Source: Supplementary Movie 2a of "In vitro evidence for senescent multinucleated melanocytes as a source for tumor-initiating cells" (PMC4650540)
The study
The authors switch on the melanoma oncogene N-RAS 61K in cultured melan-a mouse melanocytes with doxycycline. The oncogene is known to cause senescence (a cell-cycle arrest), often with several nuclei per cell. They follow the cultures over weeks.

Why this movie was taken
To follow individual cells in long-term cultures by time lapse. Cells were transiently transfected with pBabe-puro-H2-eGFP (histone 2B fused to eGFP, so nuclei are green), plated on glass coverslips and given doxycycline for 27 days before filming. This file shows GFP fluorescence only, in one panel; cell outlines are not labelled, so which nuclei share a cell cannot be read directly. A companion movie (2B) merges GFP with phase contrast. 100-fold magnification, one picture every 15 min, stated total 28 h; the file's 103 frames would cover about 25.5 h at that interval, so the exact span is unsure. No clock is visible in the frames supplied. Scale bar 50 µm.

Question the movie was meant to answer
How do the labelled nuclei behave over about a day, in number, shape, brightness and position?

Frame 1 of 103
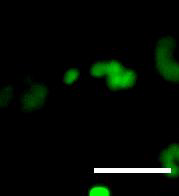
These melan-a melanocytes have spent 27 days with N-RAS 61K switched on. In human melanocytes N-RAS Q61K engages both p53 and p16–RB checkpoints, with RB dominant (PMC2806033); this is not reported here. RAS-induced multinucleation comes mostly from failed mitosis, including slippage, and rarely from fusion or nuclear fragmentation in fibroblasts (PMC4562906). H2B-eGFP is built into nucleosomes, so it marks chromatin: it would report mitosis as condensation into a bright compact plate followed by separation, and apoptosis as shrinkage into bright fragments. The day of filming tests whether these nuclei are truly static or can still divide, move apart or be lost.

At the start, the labelled chromatin looks mostly interphase, with smooth, diffuse signal and no clear metaphase plate or anaphase pair. The nuclei are strikingly irregular. A central group about 30 µm across has several joined lobes, with a separate 10 µm oval beside it; this could be one multinucleated cell, a single lobulated nucleus with a micronucleus-like satellite, or overlapping neighbours, since cell borders are unlabelled. Two nuclei at one side are curved or ring-like; ring-shaped nuclei have been proposed as a sign of chromosomal instability (PMC10822581). Signal differs widely between nuclei, probably reflecting uneven plasmid uptake, though the very bright compact one at the edge could be condensed, rounded or dying.

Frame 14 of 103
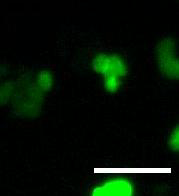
Over roughly three hours, the oncogene-expressing cells rearrange their nuclei without dividing: no nucleus condenses into a plate or splits into an anaphase pair. In the central group, the lobes shift gradually from a stretched zigzag to a compact cluster, with two broad lobes above a narrower, brighter one. Lobes that change position relative to each other fit several nuclei packed in one cell, but a pliable lobulated nucleus could fold this way too; nuclei formed by mitotic slippage are soft and deformed by microtubules in other cells (PMC13672370). Microtubule motors and actomyosin probably drive the movement, and the brighter lobe may simply be overlapping or thicker chromatin.

The small oval nucleus travels about 17 µm away from this group to the edge of the dim nuclei, while the nearby curved nucleus barely moves, so this is not stage drift. It may therefore belong to a different, migrating cell, or be transported within a very spread one.

The very bright edge nucleus now shows a broad, lobed outline, so its earlier compactness was largely cropping, which weakens the dying-cell reading.

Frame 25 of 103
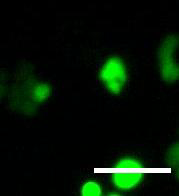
The oncogene-expressing cells keep moving and repacking their nuclei over nearly three hours, still with no metaphase plate or anaphase pair. The very bright chromatin at the lower edge moves about 14 µm into view and resolves into separate round bodies: one about 20 µm across, one about 12 µm, and the tip of a third. I called this one lobed nucleus before; it now looks like neighbouring nuclei of unequal size. They advance together, but in the companion phase-contrast film the smaller one sits in its own rounded, refractile cell beside a flatter cell with the larger one, so closely apposed cells are more likely than one multinucleated cell. They separate without visible mitotic condensation, though saturation and cropping limit that reading.

In the central group, the upper lobes slide together gradually and the cluster narrows from about 22 to 17 µm while brightening. Stacked lobes in a contracting or rounding cell would probably do this, but early condensation, mitotic or apoptotic, is not excluded. The small oval nucleus stays along the border of the dim nuclei, shifting about 8 µm, so its earlier rapid travel has slowed.

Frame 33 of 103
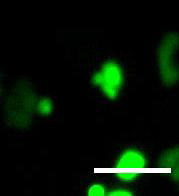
The oncogene-expressing cells still shuffle their nuclei without dividing over these two hours, and the central group now argues against condensation. Instead of shrinking further, it pushes out a side lobe about 7 µm wide that grows gradually while the main body stays smooth and bright. Lobes sliding out from an overlapping stack would do this, as would a soft nucleus budding under cytoskeletal force; early mitosis or apoptosis now looks less likely.

The small oval nucleus and the dim chromatin beside it move together by about 8–10 µm, mostly in one half-hour step, while the curved nucleus stays put. This coordinated step could mean a shared cell that contracted or migrated, but a neighbour pushed along by contact would move the same way.

The largest bright nucleus advances about 5 µm and elongates, and more of the third comes into view. The smaller one shifts back and forth, so their movement is only loosely coupled, as expected of adjacent cells.

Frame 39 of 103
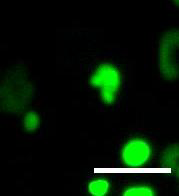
The oncogene-expressing cells show no metaphase plate or anaphase pair over these 90 minutes, but their nuclei change shape and partners. The large bright nucleus advances about 8 µm while staying elongated, then becomes round, about 18 µm across, within the last 15 minutes. Such a quick change suggests relaxation of the cytoskeletal pull that stretched it, or turning of a flattened nucleus; cell rounding before mitosis is possible, but its saturated signal hides any condensation. Its smaller neighbour becomes wedge-shaped in the same step, perhaps through contact, while the third slides about 12 µm sideways, so coupling stays loose.

The small oval nucleus travels steadily about 13 µm around the dim chromatin, which shifts mostly the opposite way late in the interval. This argues against a shared cell, though nuclei orbiting in one cytoplasm would still fit.

In the central group, the side lobe broadens into a shoulder and the lower lobe extends on a narrower neck, as expected of gradual reshaping rather than apoptotic fragmentation.

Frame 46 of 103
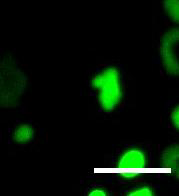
The oncogene-expressing cells keep repositioning and reshaping their nuclei over about 1¾ hours, again with no metaphase plate or anaphase pair. The large bright nucleus did not round up for division as I allowed: it alternates between round and oval while staying about 17–19 µm across, which fits fluctuating cytoskeletal load or tilting better. In the last 45 minutes it backs up about 6 µm, and its two bright neighbours retreat the same way. This shared reversal probably reflects cells pushed or pulled together through contact, because the companion phase-contrast film shows the smaller neighbour in its own rounded cell; the third could still share the large nucleus's cell.

In the central group, the lower lobe widens and its neck disappears, while the side lobe remains a distinct knob, so chromatin is being repacked rather than fragmented.

The small oval nucleus moves about 10 µm away from the dim chromatin, which drifts the other way and opens an 11 µm gap, further weakening a shared cell. Two nuclei enter near the curved one, apparently arriving from outside; their earlier history is unseen.

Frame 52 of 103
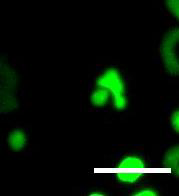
The central group comes apart into distinct nuclear bodies without mitosis. For about an hour it only tilts and thickens into a compact mass. Then, within one 15-minute step, a round body about 11 µm across emerges on one side and a lobe on a narrow neck on the other. By the end, a dark seam separates the round body from the rest, while the necked lobe stays joined.

No plate precedes this, and the pieces are smooth and unequal, unlike anaphase or apoptotic fragments. The freed body is dimmer than the stack was, so the earlier brightness probably came from overlap. This favours several nuclei, or a nucleus plus a lobulated partner, sliding apart under motor or actomyosin force. Nuclear budding is less likely at this speed, and a neighbouring cell moving off remains possible.

The large bright nucleus backs up another 4 µm, continuing its retreat, while the curved nucleus stays put. The small oval nucleus and dim chromatin now drift about 6 µm roughly the same way, leaving their relationship unresolved.

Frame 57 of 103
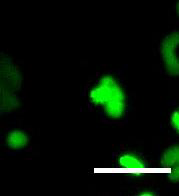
The large bright nucleus now appears to enter mitosis, the first sign of division here. It turns from round and smooth, about 17 µm across, to angular, then to a smaller, ragged mass after 30 minutes, and over the last half hour to a dense bar roughly 17 by 8 µm. That order fits condensation, prometaphase congression and a metaphase plate seen edge-on. Pyknosis or a flattened nucleus turning on its side would explain the ragged stage less well, but only chromatid separation would settle it. Its visible neighbour stays smooth-edged, which argues against shared cytoplasm, because a mitotic nucleus usually drives others in the same cell to condense (PMC6721583).

In the central group, the separated round body moves back against its partner, then turns mottled and jagged while the other lobes stay smoother. This suggests early condensation, which I had judged unlikely; overlap and saturation leave it uncertain. The companion phase-contrast film supports it: a small round refractile cell, about 17 µm across, appears around this body alone, as in mitotic rounding. If both events are mitotic, some cells have escaped arrest, or never fully arrested, after 27 days of N-RAS 61K. The curved and small oval nuclei remain in interphase.

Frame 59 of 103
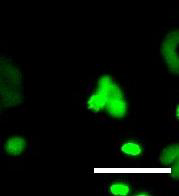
The mitotic cell has passed into anaphase and separated its chromatids, which confirms division after 27 days of N-RAS 61K. Within 15 minutes the plate becomes two compact masses about 17 µm apart, roughly across the plate's long axis; 15 minutes later they are about 27 µm apart. Kinetochore-fibre shortening and then spindle elongation would produce this, probably after APC/C–separase cleaved cohesin. Two similar sets, each about 12 by 8 µm, argue against pyknosis or a nucleus merely turning on edge. By the end no bright bridge joins them, though a thin one could be missed. Cytokinesis cannot be judged without cell outlines, so two daughters or one binucleate cell remain possible. This cell was therefore not permanently arrested, at least at mitotic entry.

In the central group, the jagged body slides about 4 µm and stands apart more clearly. It stays ragged while its partners remain smooth, consistent with prometaphase in a separate, overlapping cell, but it forms no clear plate yet.

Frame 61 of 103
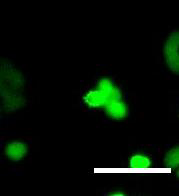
The dividing cell has probably moved from anaphase into telophase. The fully visible chromatin mass thickens from about 8 to 10 µm and becomes rounder within the first 15 minutes, as expected when chromatin begins to decondense and a nuclear envelope reforms; a disc turning toward the viewer would look similar, and saturation hides its texture. Its sister slips over the edge of the field, so their separation can only be said to stay at least about 25 µm, and whether spindle elongation has ended is unknown. Both sets shift the same way, the nearer by about 10 µm, so they probably move with the cell or with a still-connected daughter pair. Whether cytokinesis has finished remains open.

In the central group, the jagged body slides outward again and lengthens to about 15 µm, while the lower lobe stays smooth. It has been ragged for about an hour without a clear plate, which could mean slow congression under the spindle checkpoint, but overlap may hide a plate and irregular interphase chromatin is not excluded.

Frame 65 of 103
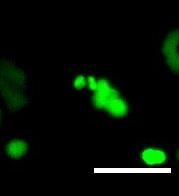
A second nucleus now divides: the jagged body in the central group was in prometaphase and reaches anaphase. Its chromatin first shows as a speckled ring about 11 µm across, fitting condensed chromosomes around a forming spindle. Over the next 30 minutes it pulls clear of the group and becomes a smooth, compact oval, probably a tilted metaphase plate. In the last 15 minutes it splits into two masses about 8 µm apart. They look unequal (about 8 and 5 µm wide) but carry nearly the same total H2B signal, so tilt explains the difference better than uneven segregation; the ring, the order and the equal halves make apoptotic fragmentation unlikely. It stayed condensed about two hours, suggesting slow alignment under the spindle checkpoint. Its partners remain smooth and in interphase, so by now it is probably in a separate, overlapping cell rather than part of one multinucleated cell.

The first daughter widens from about 13 to 15 µm, passing through a notched shape, as decondensing chromatin would. It moves about 10 µm sideways and away from where its sister left view, favouring completed cytokinesis without proving it.

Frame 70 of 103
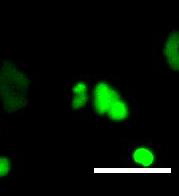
The second mitosis becomes hard to follow, because its two chromatin masses do not stay apart in view. Within 15 minutes they give way to a single oval, about 9 by 12 µm, then a rounder body. A dimmer lobe then emerges, and by the end two dimmer masses lie about 9 µm apart along an axis turned roughly a quarter-turn. The oval carries about the combined H2B signal of both masses, so neither was lost or left behind. Sister sets in a rotating, rounded cell would overlap along the line of sight in this way, then reappear as the cell spreads and chromatin decondenses. They could also have come back together after failed cytokinesis, leaving a binucleate or bilobed cell; chromatin fragmentation is unlikely, because no extra pieces form. The neighbouring lobes stay smooth, and a gap of about 4–5 µm opens, supporting a separate cell.

The first daughter stays smooth, passes through a notched, elongated form, then becomes round, about 13 µm across, and moves inward, fitting interphase reshaping. The small oval nucleus migrates farther from the dim chromatin and partly out of view, against a shared cell.

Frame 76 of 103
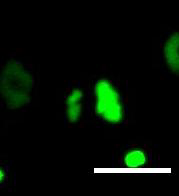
The products of the second mitosis now behave more like one binucleate or bilobed unit than two departing daughters. Over 90 minutes their masses stay about 9–11 µm apart and usually touching: a dark gap shows early, they merge into one oval 15 minutes later, then two lobes reappear. They move together by about 6 µm, while the gap to the central group doubles to about 8 µm. The bright spot in the upper lobe fades and both lobes stay dim and fairly even, as expected of chromatin decondensing after mitotic exit. Failed cytokinesis or a persistent chromatin bridge would explain the pairing, but so would two closely apposed daughters. Fragmentation is unlikely, because the two lobes share the H2B signal about equally and no further pieces form.

In the central group, the round lower lobe slides back against its larger partners until their seam disappears, narrowing the mass from about 22 to 18 µm; this is probably repacking or overlap again. The first mitosis's visible daughter stays smooth and round, about 13 µm across, consistent with interphase. The small oval nucleus slips out of view, and in the last 15 minutes a much brighter, sharper sliver of chromatin appears at the same place, perhaps the same nucleus, now condensed.

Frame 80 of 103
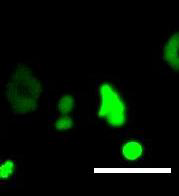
The products of the second mitosis separate into two rounder, smooth nuclei that still travel as a pair. Over this hour their centres move from about 10.5 to 12.5 µm apart, and the narrow upper lobe widens to about 9 by 12 µm, as expected when chromatin decondenses and the nuclei swell by import or flatten as the cell respreads. The pair moves about 8 µm together, leaving the central group about 16 µm behind, so it almost certainly belongs to a separate cell or cells. Two nuclei now fit better than one bilobed nucleus, but a faint link between them could be a chromatin bridge or blur. A binucleate cell and two apposed daughters remain equally possible.

The bright chromatin beyond the dim nucleus comes further into view with a knobbly, then jagged outline, and ends as a bar. This resembles prometaphase and a plate, although a dying nucleus is possible. It enters where the small oval nucleus left about an hour earlier, so it is probably that nucleus entering mitosis; the gap in view leaves this unproven. The first mitosis's daughter stays smooth and round while moving about 5 µm, consistent with interphase.

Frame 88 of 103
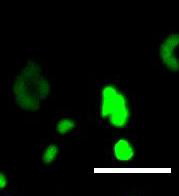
A third nucleus divides, which supports reading the jagged bar at the end of the last interval as condensed mitotic chromosomes. Within 15 minutes the bar becomes two small, flattened masses about 15 µm apart. Half an hour later the visible one is rounder, about 8 µm across, fitting anaphase and then early telophase. Both move together toward the edge and are soon mostly out of view, so cytokinesis cannot be judged. If this was the small oval nucleus, a quiet interphase nucleus early in the day was still cycling. At least some cells in this culture are clearly proliferating after 27 days of N-RAS 61K.

The second mitosis's nuclei stay close together, about 12–13 µm apart, for over an hour, then separate to about 20 µm in the last 45 minutes, leaving a clear gap. This shifts the balance from one binucleate cell toward two daughters migrating apart; the time of abscission is unseen, and two nuclei spreading within one cell remain possible. They carry nearly equal H2B signal, as even chromatid segregation would give, and the gap argues against a persistent thick chromatin bridge.

The lobed central group remains in interphase, with only slight reshaping. The first mitosis's daughter changes outline repeatedly but stays smooth.

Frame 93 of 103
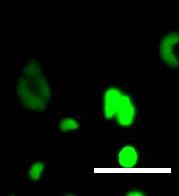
The products of the second mitosis continue to part, now looking much more like two daughter cells than one binucleate cell. Their nuclei go from about 20 to 37 µm apart in 75 minutes, almost entirely because one travels steadily outward by about 14 µm while its sister stays nearly in place, becoming bean-shaped. Such one-sided movement fits a daughter migrating on its own, with actomyosin and microtubules carrying its nucleus along. A very spread binucleate cell or a thin cytoplasmic link is still possible, because the distance between nuclei does not show when, or whether, the cytoplasm was severed.

In the central group, the notch between two lobes gradually deepens while the chromatin stays smooth, consistent with interphase reshaping. The first mitosis's daughter also stays smooth and round, drifting about 5 µm. No new mitosis is visible, so cycling seems limited to some cells during the filmed day.

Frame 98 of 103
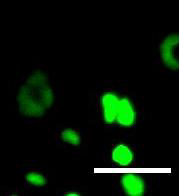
No nucleus condenses or divides over these 75 minutes, so the cells are back to moving and reshaping interphase nuclei. The daughters of the second mitosis stop parting: they stay about 36 µm apart because both now shift roughly the same way, by about 8 and 5 µm. The outer one also swings its long axis from steep to nearly flat, passing through a bean shape. Independent daughters that are no longer moving apart would do this, but the shared direction slightly revives a single, very spread cell.

In the central group, a second notch appears opposite the existing one in the last half hour, leaving two smooth elongated lobes joined at a waist. Two overlapping nuclei sliding apart fits this better than fragmentation, though a bilobed nucleus remains possible. The dim chromatin shortens into clearer lobes around its persistent hole.

A bright nucleus about 14 µm wide advances about 10 µm into view near the first mitosis's daughter. It could be the sister that left earlier, but its path outside the field is unseen.

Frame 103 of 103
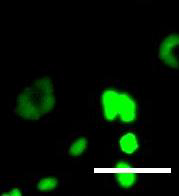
The cells in full view end the movie in interphase, with nuclei turning and drifting but none condensing or dividing. The inner daughter of the second mitosis rotates its long axis by about a quarter-turn over 75 minutes, through a bean shape, while staying smooth; dynein or actomyosin forces acting through the nuclear envelope would probably do this. It and its sister each move about 8 µm roughly the same way, and their distance falls from about 35 to 31 µm. Binucleate cell or separate daughters therefore stays unresolved here.

In the central group, the upper notch largely fills while the lower one persists, so the lobes did not keep sliding apart as I suggested; reversible overlap or a bilobed nucleus fits. The first mitosis's daughter advances about 9 µm toward this group, followed by the bright nucleus, still of unknown origin. Bright, lobed chromatin enters beyond the outer daughter in the last frames, too cropped to stage.

Over roughly a day, persistent lobed and ring-like nuclei coexist with dividing cells, so the population was not uniformly arrested; whether multinucleated cells produced the dividing ones remains open without cell outlines.

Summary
After 27 days of N-RAS 61K, these melanocytes show two behaviours side by side. H2B-eGFP reports chromatin shape; RAS-driven senescence and its checkpoints are known from other work and were not measured here. For the first 12 h, no visible nucleus clearly divides. Nuclei migrate, turn and repack, probably through dynein and actomyosin forces. At about 12.5 h a round body parts from the central lobed group. A large bright nucleus condenses from about 13 h, forms a plate by 13.75–14 h and has separated into two masses by 14.25 h. The body from the central group is ragged from about 13.75 to 15.5 h, then splits at 16 h; its products overlap, reappear and lie about 37 µm apart by 23 h. A third nucleus splits at 20 h and soon leaves view; it is probably the small oval nucleus, which left at the same place about an hour before condensed chromatin came in. The remaining central lobes and ring-like nuclei persist in interphase to 25.5 h. Some cells had therefore escaped arrest or never entered it, while others stayed undivided.

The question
Partly answered. Nuclei changed position and outline throughout, and some increased in number through mitosis. The clearest division is plate to separated chromatin in frames 57–61. The second (frames 56–65, products to 103) is well supported: its two masses carry nearly equal H2B signal when they first split and again hours later, and the single body between carries about their sum, so the sets overlapped rather than fragmented. The third (frames 76–88) leaves view early. The curved and dim ring-like nuclei never divided (frames 1, 39, 80, 103). The central group became more compact and brighter, but overlap, saturation and reporter accumulation could all contribute. Without outlines, this movie cannot show whether a multinucleated cell produced the dividing nuclei, or whether cytokinesis finished. So few nuclei give no reliable dividing fraction.

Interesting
1. A body emerging from the lobed group divides while its partners stay smooth. The companion phase-contrast film shows a small cell rounding up around that body alone at about 13.5 h, so it is almost certainly a separate cell at mitosis. Its origin is uncertain: the authors describe cells budding from multinucleated cells, and their Movie 1 shows a small nucleus drawn out of a lobed one without mitosis, but a cell lying over the group would look similar here. Membrane and H2B labels, filmed in three dimensions from earlier, would tell.

2. That mitosis is slow, about two hours condensed, and its products overlap before parting. Delayed chromosome alignment under the spindle checkpoint is likely; in RAS-expressing fibroblasts mitosis is compromised and often ends in slippage (PMC4562906). Here the halves are about equal, so gross missegregation is unlikely, though single chromosomes would escape notice. Confidence is moderate for the delay and low for the cause and for cytokinesis. Tubulin and kinetochore reporters, checkpoint inhibition and daughter chromosome counts would test it.

3. Holes persist in ring-like nuclei for much of the day. Ring-shaped nuclei have been proposed as a marker of chromosomal instability (PMC10822581); centrosome-centred dynein pulling, altered lamina or earlier faulty mitotic exit could shape them. The persistent shape is fairly sure, though one ring is cropped; the cause is a guess. Lamin and centrosome staining, DNA content and dynein inhibition would help, with uninduced controls.

